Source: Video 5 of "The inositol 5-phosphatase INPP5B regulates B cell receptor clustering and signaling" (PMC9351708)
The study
The authors use the chicken B cell line DT40, with both copies of INPP5B fused to an auxin degron so that adding auxin destroys the protein. They activate the B cell receptor with anti-IgM antibody, which stands in for antigen, and ask what INPP5B does in the response.

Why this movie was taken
It is the control of a pair; these INPP5B Degron/Degron cells received vehicle instead of auxin, so they keep INPP5B. They stably express LifeAct-EGFP, a probe for F-actin. Live cells were loaded onto glass coated with anti-IgM and filmed by TIRF microscopy as they landed; TIRF lights only about the 100 nm next to the glass, so the image shows the contact face. Single panel, one channel; the colours appear to be a false-colour intensity scale (no key given). The printed clock runs from 00:00 to 07:09, apparently min:s, which would be about 2 s per frame. Imaged at 39.5–41°C. Scale bar 10 µm.

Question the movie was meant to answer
Where is F-actin at the contact face of a control B cell after it meets the antibody-coated glass, and does that change over time?

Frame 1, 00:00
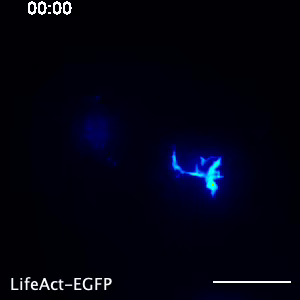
These DT40 B cells are meeting anti-IgM on the glass, which crosslinks their B cell receptors as a surface-bound antigen would. In other B cells, receptor signalling through Syk, PLCγ2, Vav and Rac drives Arp2/3-dependent actin growth, so the cell spreads over the antigen. F-actin then often thins in the centre and concentrates in a peripheral ring, while receptor clusters gather inward. The membrane lipid PI(4,5)P2 favours filament assembly, restrains cofilin and helps anchor actin to the membrane. INPP5B can remove its 5-phosphate, so the enzyme could help decide where actin is dismantled. These cells keep INPP5B, and LifeAct-EGFP will show the normal actin pattern against which its loss is judged.

Two cells are at different stages of landing. One has barely touched: its F-actin is a faint haze with a few dim points beside it, probably tips of microvilli reaching the antibody first while the cell body lies mostly beyond the TIRF field. Its neighbour already grips the glass through branched, actin-rich ridges spanning about 6–7 µm, probably membrane folds or merged protrusions. Neither cell has a rounded, spread contact or an actin ring, so this is the start of engagement, before any central clearing.

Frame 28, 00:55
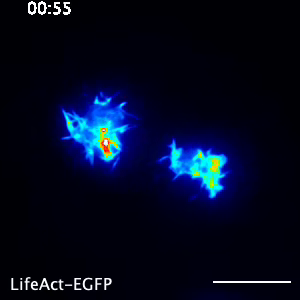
The late-landing cell goes from touching the antibody at scattered points to gripping it with a spread, actin-rich contact about 10 µm across, spikes included. It first engages through separate thin spikes, probably filopodia or microvilli, and an interior ridge (00:19–00:28). F-actin then fills in between them, mostly after 00:36. This order suits local receptor signalling that starts at the protrusion tips, followed by branched, probably Arp2/3-driven growth that joins the footholds. Membrane settling closer to the glass would also brighten LifeAct in TIRF, but the new spikes and webbing suggest real remodelling.

Two foci intensify along the interior ridge, and the one nearer the edge extends into the densest F-actin in the contact. They may be sites of strong local assembly or folds pressed to the glass. The neighbour keeps its original ridges and mainly fills the gaps between them, widening less. In both cells F-actin is still building inside the contact, with no cleared centre or continuous peripheral ring.

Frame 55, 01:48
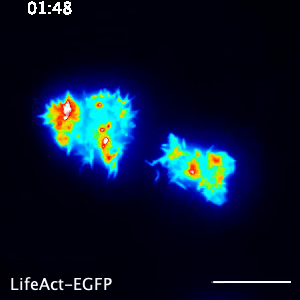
The late-landing cell shifts from joining separate footholds to advancing a broad, spiky margin, and its contact widens from about 10 to 13 µm while its area roughly doubles. On the side away from its neighbour, the mesh of spikes thickens by 01:12, then becomes a dense lobe that spreads outward and by 01:48 holds some of the strongest LifeAct signal. This fits branched assembly, probably Arp2/3-driven, filling in between spikes as they recruit more receptors to the antibody. The lobe grew from this cell's own spikes, though another cell overlapping there cannot be excluded.

The interior-ridge foci dim slightly around 01:04–01:12 and recover, staying almost in place while the edge advances, so they are probably anchored folds or sites of sustained assembly. F-actin also rises across the contact, mainly after 01:19, partly perhaps because membrane settles closer to the glass. The neighbour widens too, strengthens an interior focus and extends a thin process. Small foci appear along the first cell's margin, but neither cell has a continuous ring or cleared centre: net F-actin accumulation still dominates, even with INPP5B present.

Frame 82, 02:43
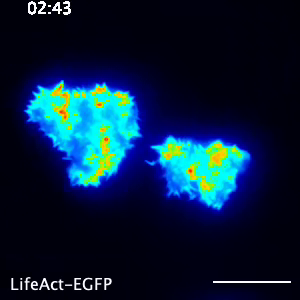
The late-landing cell begins redistributing F-actin as it spreads: dense interior stores shrink while the margin advances, widening the contact from about 13 to 15 µm. The outer lobe extends from about 02:07 and loses its densest LifeAct signal in steps, leaving a narrow streak by 02:43. The long spikes opposite the lobe are joined by a sheet, mostly after 02:07, and actin later lines its edge, consistent with branched growth, probably Arp2/3-driven, between filopodia-like supports.

Between lobe and ridge, F-actin thins into dimmer patches from about 02:16, while small patches strengthen near the margin. Bleaching alone would not produce this opposing pattern, so local disassembly or spreading of the network is likelier, though membrane lifting could contribute. The ridge foci weaken but hardly move.

The neighbour also widens and fills between its spikes. Its dense F-actin grows until about 02:04, then shrinks modestly. Its brightest focus dims by 02:16–02:20 but partly recovers in the same place by 02:43, so assembly there is being renewed. Net accumulation is giving way to turnover, but central clearing is patchy and no continuous ring exists. INPP5B's PI(4,5)P2 removal could favour this disassembly; the control alone cannot show it.

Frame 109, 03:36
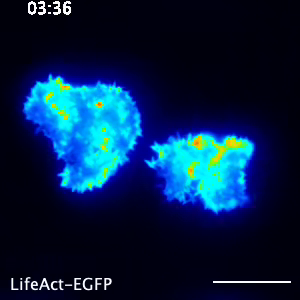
The late-landing cell keeps dismantling its interior F-actin stores, while its neighbour loses some of its own and then starts rebuilding. The late-landing cell widens little, reaching about 16 µm, though one end still creeps outward. Its ridge and outer lobe break into small puncta, most clearly after 03:19, while its neighbour-facing edge becomes rounder. Dim areas between lobe and ridge enlarge, and a thin, broken band of actin remains along part of the margin. One focus away from the ridge flares around 03:24–03:30 and falls back without moving, so local assembly persists. Depletion of dense stores with the footprint kept suggests disassembly, probably by cofilin and related factors, though bleaching or membrane lifting could add to the overall dimming.

In the neighbour, two patches fade by about 03:19, halving its dense F-actin. New foci then build along one margin, and an interior patch becomes a branched streak reaching it. A smooth, lamellipodium-like sheet spreads on its far side until about 03:22, then dims and becomes notched, perhaps by ruffling or partial withdrawal. One persistent interior focus also hardly moves here, so clearing remains uneven and neither cell has a complete ring.

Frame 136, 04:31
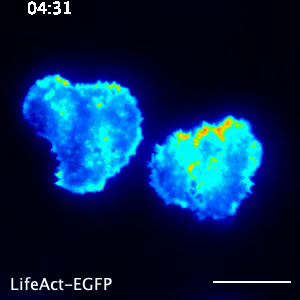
The two cells now diverge: the late-landing cell goes on clearing its interior F-actin, while its neighbour completes a second round of building and keeps spreading. In the first cell the footprint creeps only to about 16–17 µm as the ridge and lobe lose most of their puncta, despite a brief flare in the lobe around 04:04–04:12. A thin actin rim persists along much of its smoother margin, approaching the peripheral ring described in other B cells. The neighbour's gains until about 04:08 argue against bleaching alone; disassembly with continued assembly at the edge is likelier, though membrane lifting remains possible.

The neighbour's marginal and interior foci peak near 03:55, then fragment, and its dense interior F-actin declines after about 04:10. The marginal remnants join new patches in a broken band as that edge advances, suggesting local turnover and reassembly. Its contact rounds up, its short axis growing from about 10 to 13 µm, with webbing filling between spikes mainly after 04:19. Its far side re-advances, so the earlier notching was temporary. Both cells retain INPP5B, so this difference reflects normal variation or timing.

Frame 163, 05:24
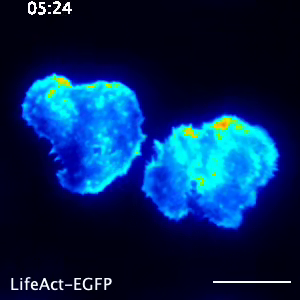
The neighbour now clears its rebuilt interior F-actin while its margin advances: its last dense interior stores are nearly gone by about 04:43, and its contact widens from about 15 to 18 µm. This resembles the late-landing cell's earlier course, though here it follows a partial loss and a regrowth. The dense marginal band breaks up by 04:55, but foci rebuild along that edge from 05:07, implying repeated disassembly and assembly rather than bleaching. A focus on the far side peaks near 04:43, then fades as a smooth, actin-rich sheet advances there, consistent with Arp2/3-driven growth. Part of that sheet dims and becomes notched by 05:24.

Two F-actin-poor zones flank a persistent central patch, so clearing is off-centre. A cleft deepens between two lobes from 04:55, perhaps where adhesion fails or membrane lifts.

The late-landing cell keeps its footprint, now about 17 µm, and much of its rim, while the zone beside its concave edge dims further. Foci flare at its margin near 04:55 and at its lobe near 05:19, so clearing coexists with local assembly. Neither cell has a complete ring.

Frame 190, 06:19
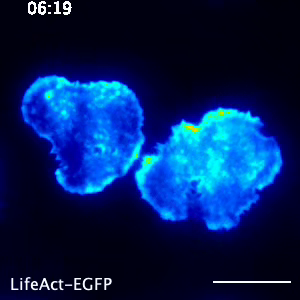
The neighbour moves further toward an edge-weighted actin pattern while it still spreads, its contact widening from about 18 to 19 µm. On the side facing the first cell, a band of F-actin builds from about 05:43 as that edge advances, beside an interior zone that stays actin-poor. On the far side, the notch deepens until about 05:31, then partly refills behind small spikes. From about 06:05 a thin-rimmed sheet pushes past the old edge there, leaving an actin-poor strip behind it, as a new lamellipodium would. A shallow indentation remains at one end of this sheet.

A dense marginal focus travels outward with its own edge, peaks around 05:52–06:00, then thins into an arc. Another disperses by 05:31 and a focus re-forms nearby by 06:19, consistent with repeated local assembly and disassembly. The central patch persists but loses its densest points, and the cleft remains.

The late-landing cell holds its footprint. Its lobe foci fade by 05:31 and its interior dims, leaving a thinner but more continuous rim, weakest at the concave edge. This is the closest to a peripheral ring so far, though puncta remain inside. Bleaching may add to the dimming, but not to the neighbour's new band.

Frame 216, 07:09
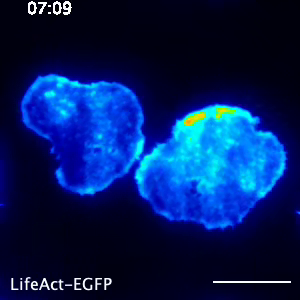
The neighbour now spends its actin mainly on closing gaps in its margin rather than widening, since its contact grows only from about 19 to 20 µm. The cleft between its lobes fills with a thin, actin-poor sheet by about 06:36, leaving a small interior hole, so that gap was temporary, through either local lifting or retraction. Most of the jagged far edge smooths by 06:43 behind a thin actin rim, but a shallow indentation at one end of it persists to 07:09. A focus at the indentation on another side peaks around 06:36–06:43, then stretches into an arc as that edge bulges outward. Beside it, another arc weakens and rebuilds, consistent with recurrent, probably Arp2/3-driven assembly. The central patch becomes more diffuse, but the interior is not cleared.

The late-landing cell holds its footprint as its interior and much of its rim dim. Its neighbour-facing edge brightens until about 06:43, then fades, so edge turnover continues.

With INPP5B retained, F-actin has shifted from early spikes and interior stores toward the edge, unevenly and at different times in each cell. INPP5B's contribution needs the auxin-treated comparison.

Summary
Anti-IgM on the glass crosslinks B cell receptors. In other B cells, the resulting signalling drives Arp2/3-dependent actin assembly, spreading and later interior actin loss (PMC6591008, PMC8076898). Here two INPP5B-retaining cells follow that course unevenly. At 00:00 one barely touches the glass, while its neighbour grips through branched, actin-rich ridges. The late-landing cell adds spikes, fills between them and accumulates dense interior F-actin by 01:48. It then loses those stores in steps, mostly between about 02:30 and 03:36, as it spreads to about 16 µm. Its footprint later creeps only to about 17 µm, and a thin rim outlasts most interior puncta.

The neighbour builds until about 02:04, loses about half of its dense F-actin by 03:19, rebuilds until about 04:08, then clears most of its dense interior stores by 04:43. Its margin keeps rebuilding foci as it spreads to 19–20 µm. By 07:09 it has filled its cleft with an actin-poor sheet. Continued assembly at edges while interiors thin fits turnover, probably by cofilin-type disassembly and Arp2/3 growth. Bleaching and membrane lifting may add to the dimming. Neither mechanism was measured.

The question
This movie answers it partly. In control cells F-actin first lies in spikes, ridges and dense interior stores (00:00, 01:48), then declines inside and becomes weighted toward the margin (03:36 to 07:09). So the pattern does change over time. The late-landing cell shows it best: its interior stores at 01:48 are reduced to puncta at 03:36, its rim is most continuous near 06:19, and by 07:09 a thinner rim surrounds a dim interior. The neighbour is less complete, with marginal arcs and actin-poor zones but a diffuse central patch at 07:09. There are only two cells, at different stages, and no membrane marker to exclude lifting. INPP5B's role cannot be judged from this movie alone. In the companion auxin-treated movie (Video 6), the two clearly visible cells reach only about 12–13 µm and keep actin-rich interiors to the end. That fits a role for INPP5B in clearing and spreading, and argues against bleaching as the main cause here if illumination was the same, but it is also very few cells.

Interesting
1. The neighbour grips first, yet its dense F-actin begins to fall at about the same time as the late-landing cell's (after about 02:04), regrows from 03:19 to 04:08 and only then clears. Time since first contact may not set clearing, and loss can be reversed. I am confident of the order but not the cause, given two cells; a shared imaging change could help the first fall, though not the regrowth. Test: image labelled receptors or calcium with LifeAct in many cells, aligned by landing time.

2. Some interior foci barely move while the edge advances by micrometres (about 00:55 to 03:36), and several dim and recover in place. They could be anchored membrane folds or assembly sites fixed over receptor clusters. I am confident they are stationary, but unsure of their identity. Test: two-colour TIRF with a membrane dye and Arp2/3 or labelled BCR, plus FRAP.

3. As the two margins come within about 1 µm, both facing edges carry locally enriched F-actin (about 05:43 to 06:55). The late-landing cell's enrichment is the clearer, peaking near 06:43; by 07:09 the neighbour's facing edge is no brighter than the rest of its rim. Contact between cells might stimulate edge assembly, or this may be chance, since the neighbour's strongest foci lie elsewhere. My confidence is low. Test: compare facing and free edges across many pairs, and against isolated cells.

